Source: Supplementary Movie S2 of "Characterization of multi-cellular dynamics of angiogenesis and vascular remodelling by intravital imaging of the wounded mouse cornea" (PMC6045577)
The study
The authors place three sutures in the cornea of adult mice, which makes vessels grow into this normally vessel-free tissue, and film the vessels in living, anaesthetised mice carrying fluorescent reporters.

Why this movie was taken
It is a continuous recording of sprouting vessels at subcellular resolution, 9 days after suturing. The mice are Cdh5(PAC)-CreERT2:R26R-eYFP, treated with tamoxifen so that endothelial cells express eYFP (green). Filopodia are thin, actin-rich protrusions of the tip cells that lead sprouts. Single panel, wide-field epifluorescence, 25x objective. Z-stacks were taken every 5 min and images with filopodia in focus were selected for the movie, so other structures may be out of focus and the focal plane may change between frames. The printed clock runs from 0 to 230 min. Scale bar 20 µm. Individual vessels are not labelled in the first and last frames.

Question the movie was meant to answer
How do tip cell filopodia of sprouting vessels behave over a few hours in a living adult mouse?

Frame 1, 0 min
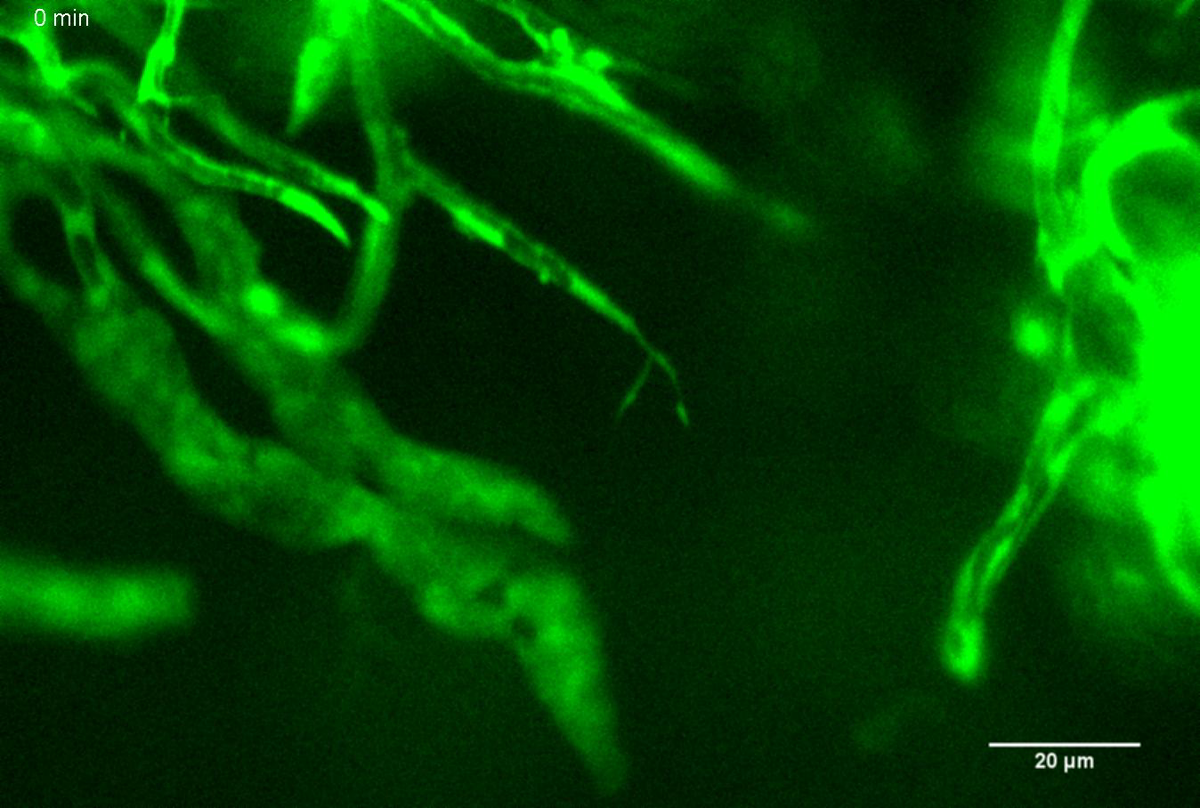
Nine days after suturing, endothelial cells are building vessels in the normally avascular mouse cornea, and this field catches several sprouts extending into tissue that has no labelled vessels yet. In injured corneas, VEGF-A from the inflamed tissue is a main driver: a tip cell senses it and leads, while stalk cells behind it lengthen the sprout and open a lumen. Tip cells probe the matrix with actin-rich filopodia, which carry VEGF receptors and can make first contact with other vessels. Because eYFP fills recombined endothelial cells, it reports their shape, not actin, signalling or blood flow.

The clearest tip cell leads a slender sprout, about 40 µm long, branching from a vessel in the network. Its front tapers into a fork of two fine processes, each roughly 10 µm long, so it is probably exploring two directions. Other sprouts are at different stages: wide, blunt-ended ones show no filopodia, though defocus could hide them, and a narrow one from the opposite, densely labelled vessel mass has paired bright edges around a dimmer core, suggesting a lumen. A rounded eYFP-positive body beside that mass could be a cell or a sprout seen end-on. The recording will test whether filopodia persist, retract or guide advance over hours.

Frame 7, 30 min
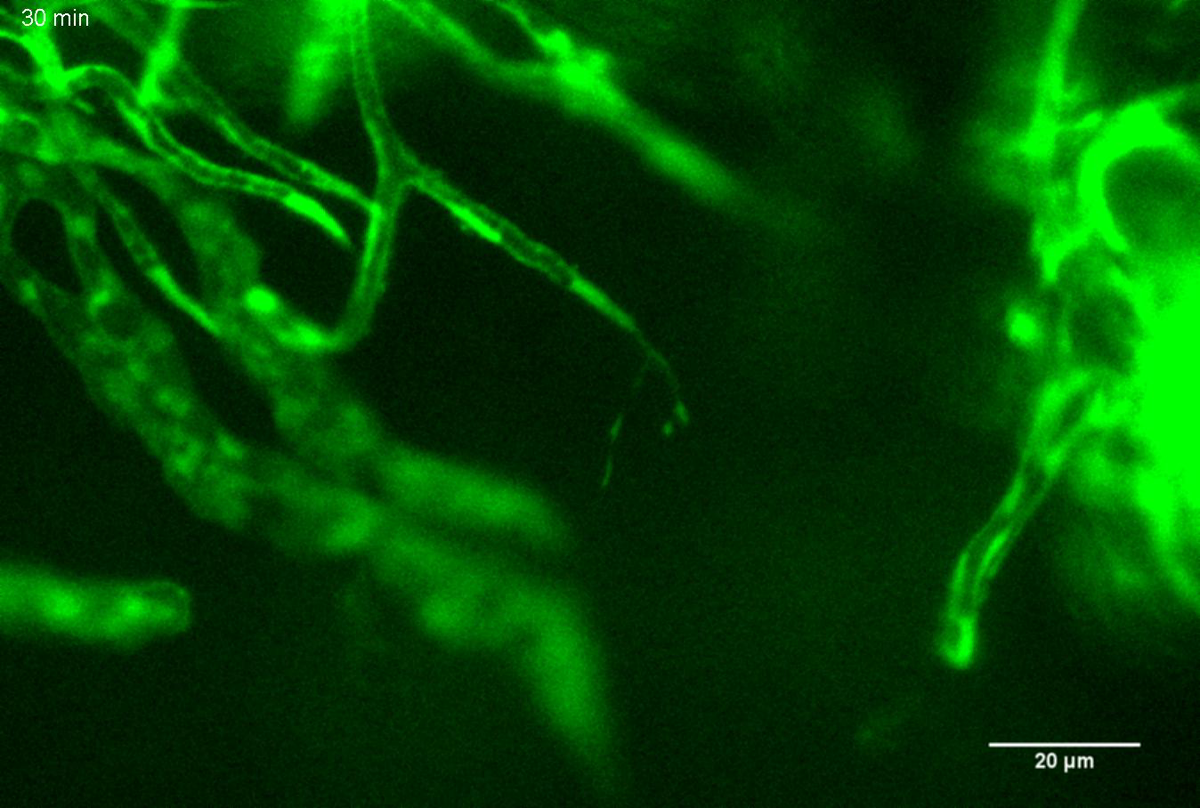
The tip cell is lengthening its filopodia unequally while the sprout behind it holds position. One arm of the fork grows from about 10 to nearly 19 µm: about 5 µm in the first 5 min, the rest by 25 min, and then it holds. Actin polymerising at the filopodial tip probably drives this, though a process tilting into focus could account for part of it. As the arm lengthens, a swelling on its shaft slides back toward the cell at about 0.1 µm/min, so the end and the contents behind it are moving in opposite directions. The other arm stays near 10 µm but gains a small, separate-looking spot beside its end from 5 min on, perhaps a side branch joined by a process too thin to resolve. The tapered cell body does not measurably advance, so here probing runs ahead of migration.

Behind the tip, paired bright walls flank a dimmer core along much of the shaft, suggesting that the lumen reaches close to the solid leading end. They sharpen and fade with focus, so lumen growth cannot be inferred. The narrow sprout on the opposite side shifts about 2 µm along with its neighbouring rounded body, more consistent with tissue movement than retraction.

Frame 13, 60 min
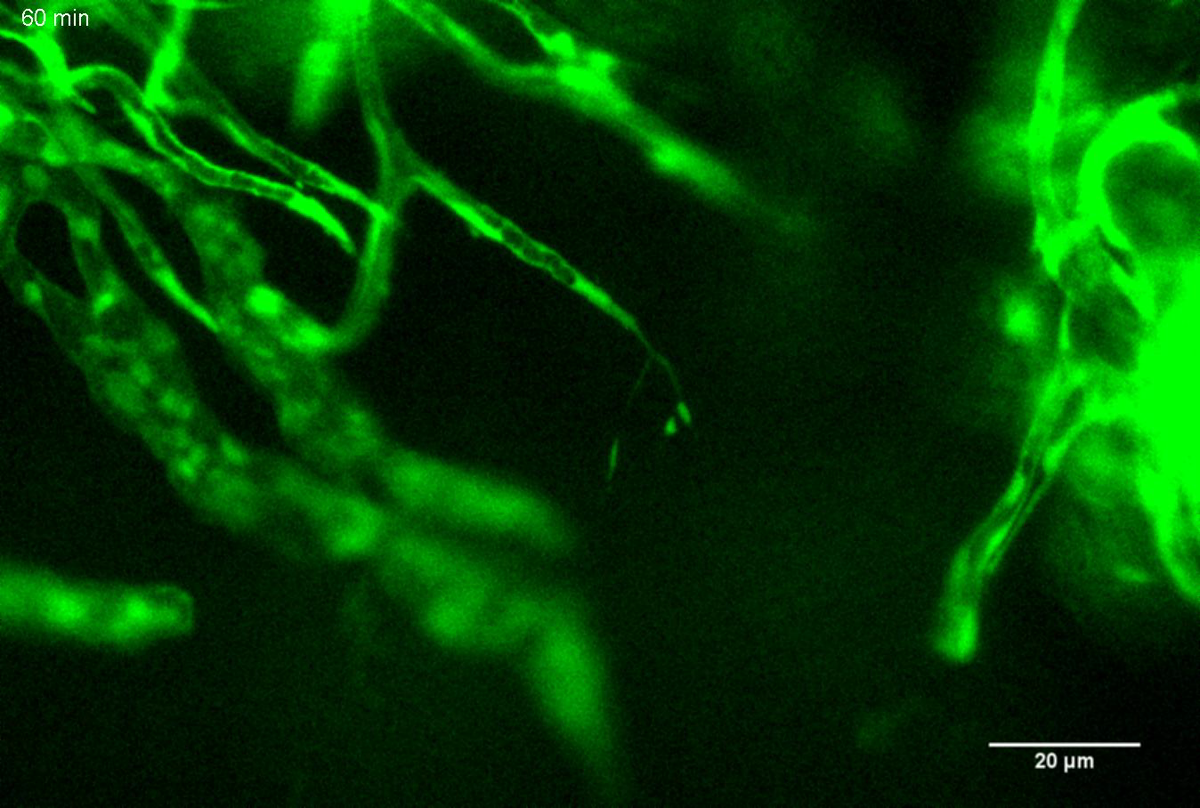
The tip cell has switched from extending to holding its filopodia, while material inside the long arm moves back toward the cell. The arm still reaches 18–19 µm from the fork, the short arm stays near 10 µm, and the solid front does not advance. A second elongated swelling near the long arm's end slides rearward from about 17 to 15 µm between 35 and 60 min, following the first, which fades nearer the fork. Both move at about 0.1 µm/min while the bead on the short arm stays still, so drift is unlikely. Actin flow could carry them, but in cultured HeLa filopodia it runs at about 2.5 µm/min [PMC2518865], so something slower, or a load gripped by matrix, must be involved. The filopodial end is probably anchored; eYFP cannot show how. The spot beside the short arm keeps its place and brightens, favouring a side branch over a passing cell.

At the opposite vessel mass, a fine strand spanning the gap between a vessel's pointed end and the base of the narrow sprout stands out clearly. It was already visible at 0 min and only sharpens with focus, so it is not new growth. It may be a bridging endothelial process or a thinning old connection.

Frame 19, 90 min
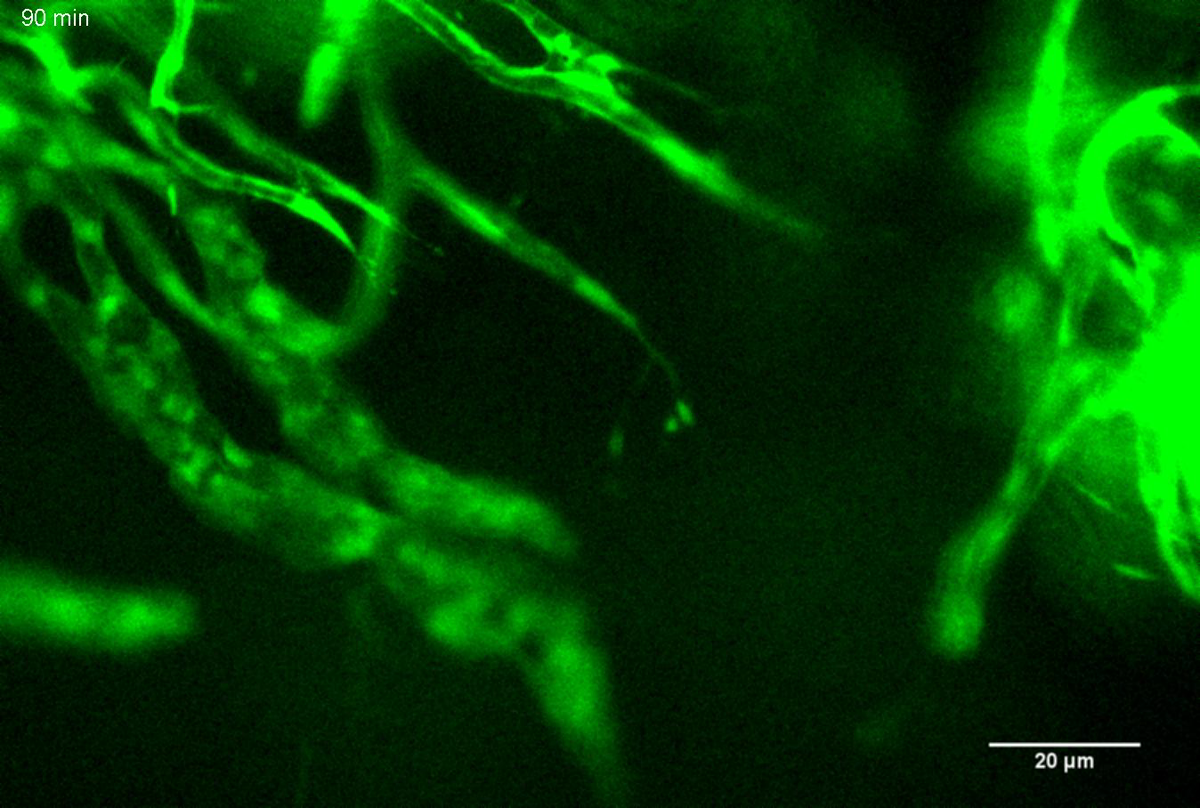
The tip cell is still holding its filopodia: the short arm's end keeps its position and the solid front does not advance. The swelling on the long arm lies about 2 µm closer to the fork than at 60 min. It has moved steadily, at the same rate as before, through the change of plane around 80 min, while a faint trace remains near the arm's old end. So the contents are probably moving back along a filopodium that has not retracted. The spot beside the short arm is also drawn about 1 µm toward that arm. An arrest of at least an hour suggests that filopodial extension alone does not commit the cell to migrate.

The new plane shows probing elsewhere. Hair-thin processes reach past the pointed end of a neighbouring sprout and across an adjacent vessel, and the larger sprout near the tip cell now ends in a tapered, faintly trailing front. They appear as nearby walls sharpen, so most were probably present before; defocus had hidden fine endothelial structure.

The strand at the opposite vessel mass persists, though its lower end blurs by 90 min, consistent with a stable link rather than a transient filopodium.

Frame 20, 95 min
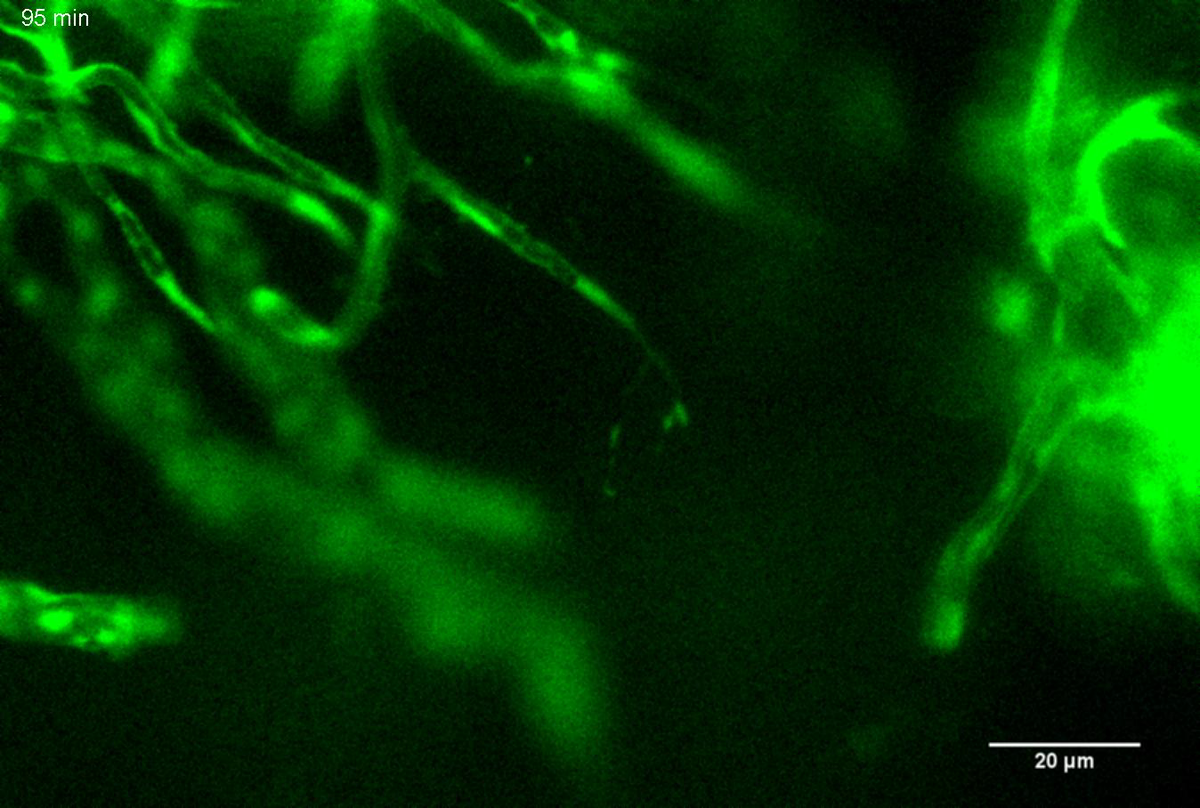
The tip cell keeps its solid front in place while its long filopodium now shows a reach of 20–21 µm from the fork. A thin, beaded process continues roughly 5 µm past the former swelling. A very faint spot already lay near its new end at 90 min, so some or all of this segment probably came into focus rather than grew in 5 min. Either way, the filopodium has not retracted, even though its swelling has slipped a little nearer the fork. The spots at the other arm's end resolve into a small V, strengthening the side-branch reading and suggesting that this filopodium splits near its tip. A faint spot lies a few micrometres past the V.

The focal plane has clearly moved: the wide vessels blur while paired walls sharpen along the tip cell's sprout and a slender neighbour, consistent with lumens close behind narrow fronts. The curved parent vessel shows a rounded, bright end where it seemed to join a wide vessel, so it may instead overlie it. The strand at the opposite vessel mass persists.

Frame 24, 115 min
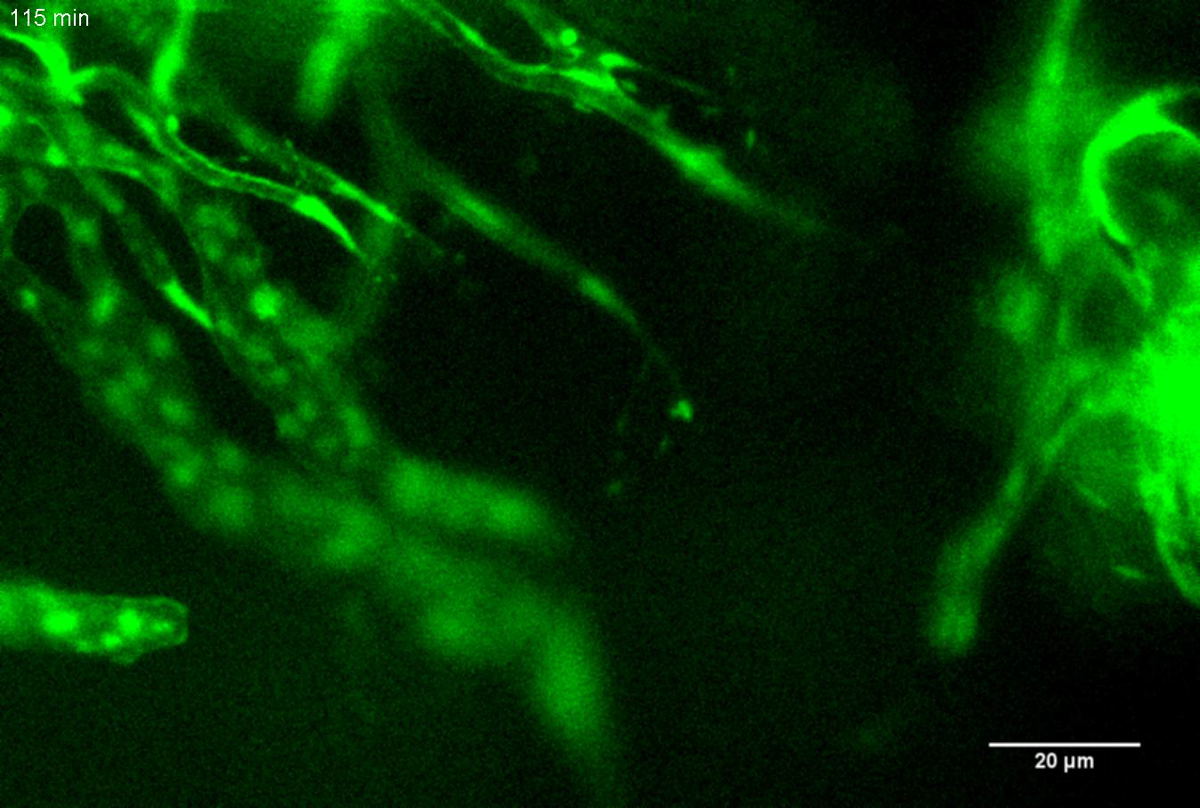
The tip cell keeps its filopodia anchored for another 20 min: the far end of the long arm and the bright end of the short arm hold position within about 1 µm, and the cell front does not advance. The shafts fade into beads as the sprout drifts out of focus, so this is not retraction. The long arm's swelling continues rearward by about another micrometre. On the short arm the V closes toward a single bright body, while the spot a few micrometres past it grows brighter, suggesting that the side branch continues there.

The slender neighbour again shows a hair-thin process crossing the vessel ahead. Traces of it now reach about 5 µm farther than at 90 min in a similar plane, so this filopodium is probably extending, although focus could contribute.

The blunt sprout, now sharp, has a thin, closed, rounded wall without resolvable filopodia, probably the end of a lumenised vessel rather than an active tip.

The rounded body at the curved vessel's end stays bright while the curve itself blurs, so which vessel it belongs to is unclear from this plane.

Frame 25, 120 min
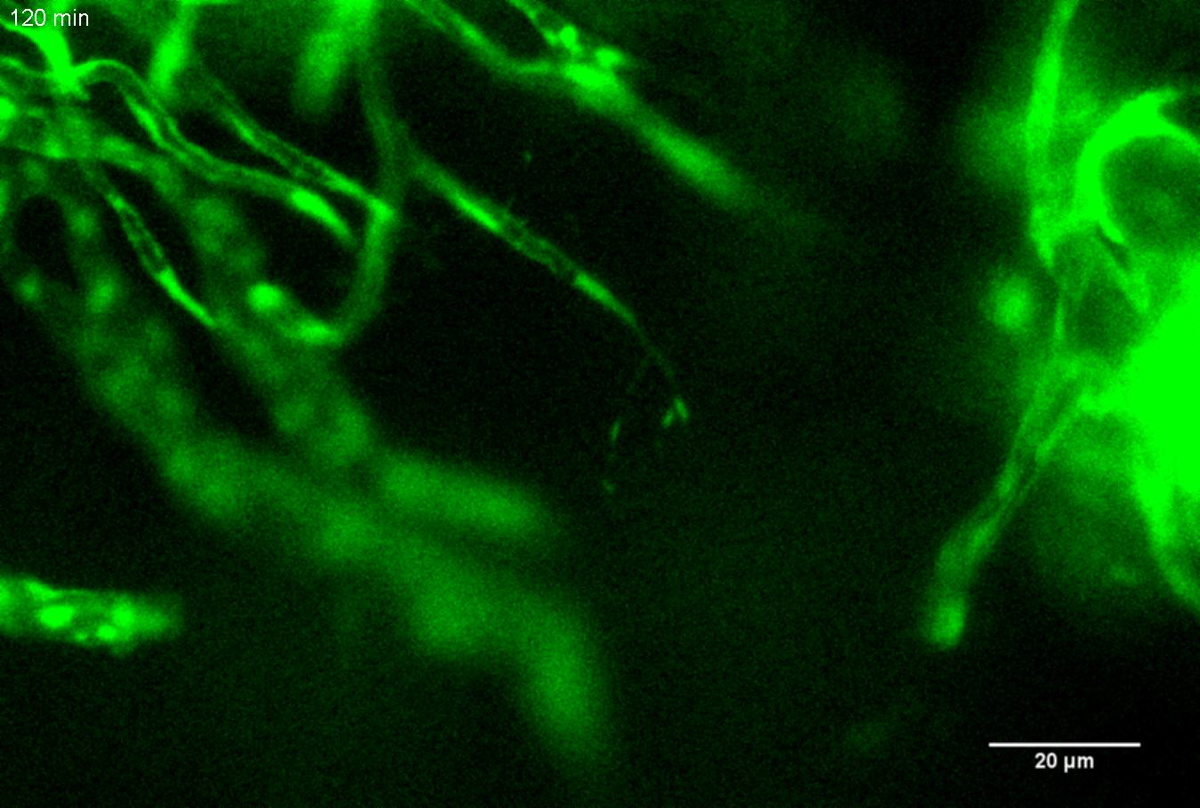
The tip cell appears here as it was near 95 min, so this view is probably out of sequence and does not show new behaviour. The V on the short arm is open again, the faint spot past it has dimmed, and the long arm's swelling sits back at its 95 min position. Unconnected vessels across the field, including the blunt sprout and the opposite vessel mass, return to their 95 min positions and focus too. Cells would not reverse twenty-five minutes of separate movements together in 5 min. What the view does support is structure: paired walls flank a dimmer core along the shaft, while the narrow front stays solid.

The slender neighbour's paired walls reach a bright spot on the curved vessel. This could be a contact or a forming anastomosis, but overlap is possible. The absence of its hair-thin process here says nothing about retraction.

At the opposite vessel mass, the strand links the pointed vessel end to the narrow sprout's base.

The rounded body is continuous with the sharp curve while the wide vessel blurs, so it probably belongs to the curved vessel.

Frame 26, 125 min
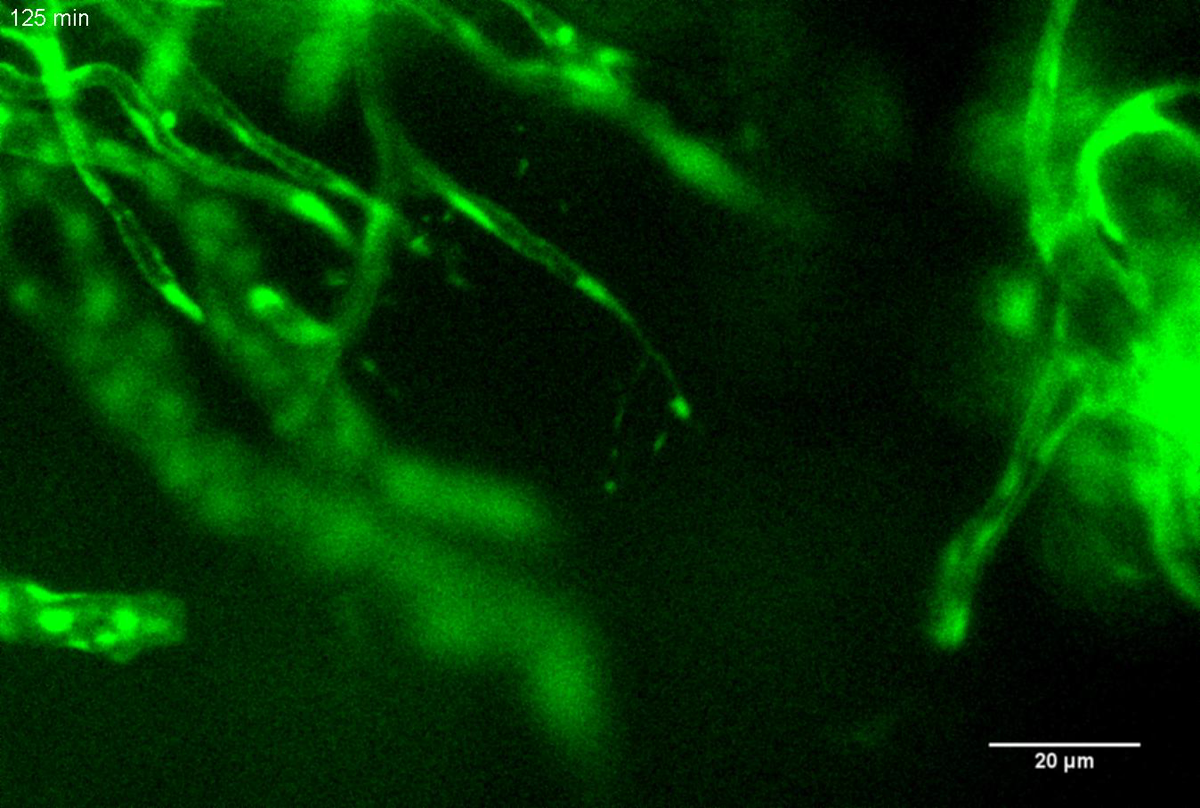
The tip cell keeps both filopodia extended and its solid front stationary, while label is redistributed along them compared with 115 min. The long arm's swelling continues to slip toward the fork and fades as its far end brightens about 20 µm from the fork. On the short arm, the V has closed into one rounded body, and the elongated spot about 3 µm beyond, already visible at 115 min, stands out brightly. Part of the side branch's contents has probably drawn into the main arm while the rest lies farther out. Focus also changes along these thin processes, so growth is not established.

The clearest change is near the slender neighbour's meeting point with the curved vessel: small spots and short streaks appear beyond it, in the gap beside the tip cell's sprout. They are probably segments of filopodia crossing the vessel, as seen at 90 and 115 min, although debris or labelled fragments remain possible. If they are filopodia, this neighbour is probing past the vessel, which weakens the case for a completed anastomosis.

The strand at the opposite mass persists, with its upper part fainter.

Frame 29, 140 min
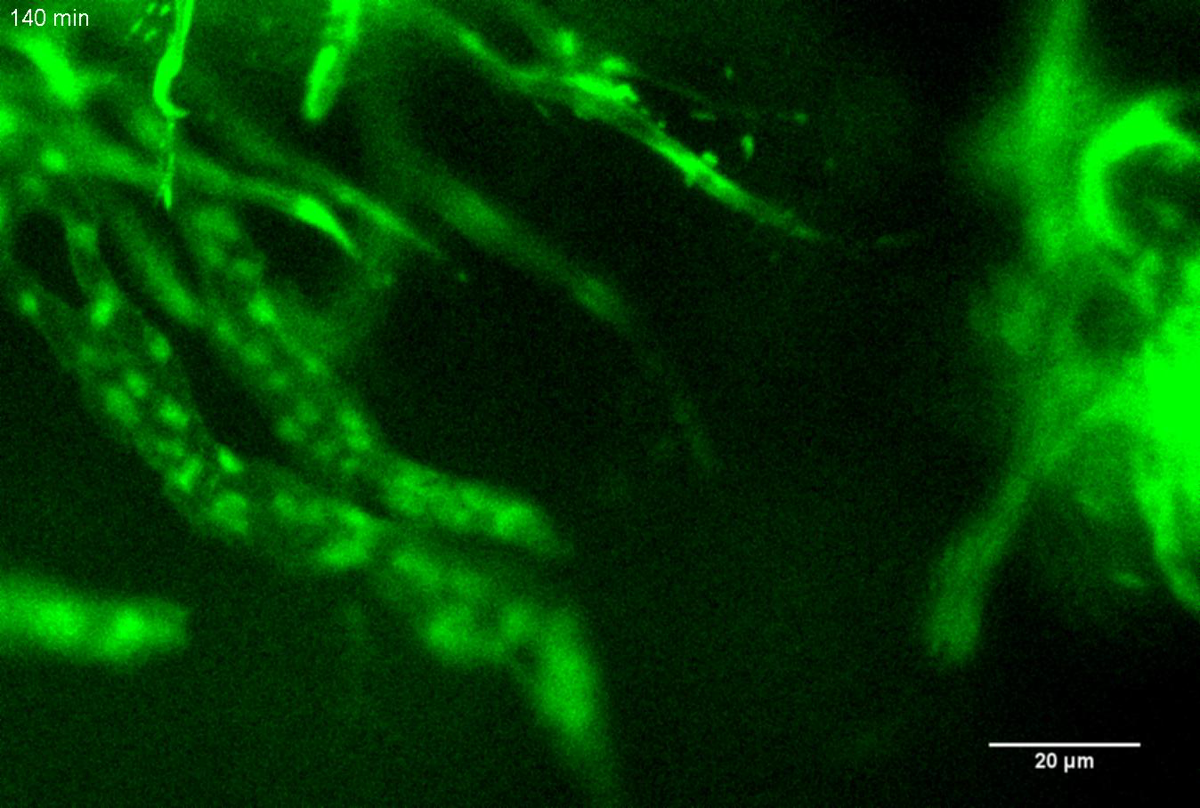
The tip cell begins a second round of extension, this time in its short filopodium, while its solid front stays put. For two hours this arm ended near 10 µm; a faint process now passes its bright end, reaching about 13 µm at 130 min and 15–16 µm at 135 min, and a blurred version is still visible at 140 min. The gain of roughly 0.5 µm/min is comparable with the long arm's early growth. The stepwise lengthening starts while the fork is still in reasonable focus and nothing lay there earlier, so real growth is more likely than tilt alone. The other arm was still extended at 135 min; its later loss is defocus.

The focus change at 140 min reveals probing by other sprouts. The larger sprout nearby carries small spots and short spikes along its flank, with thin segments about 13 µm beyond its front, so protrusive activity probably extends behind the tip. Another narrow sprout ends in a fine fork. Since blurred versions were already present, none is clearly new.

The slender neighbour's tapered end now passes roughly 10 µm beyond the curved vessel, so any apparent contact there was more likely a crossing.

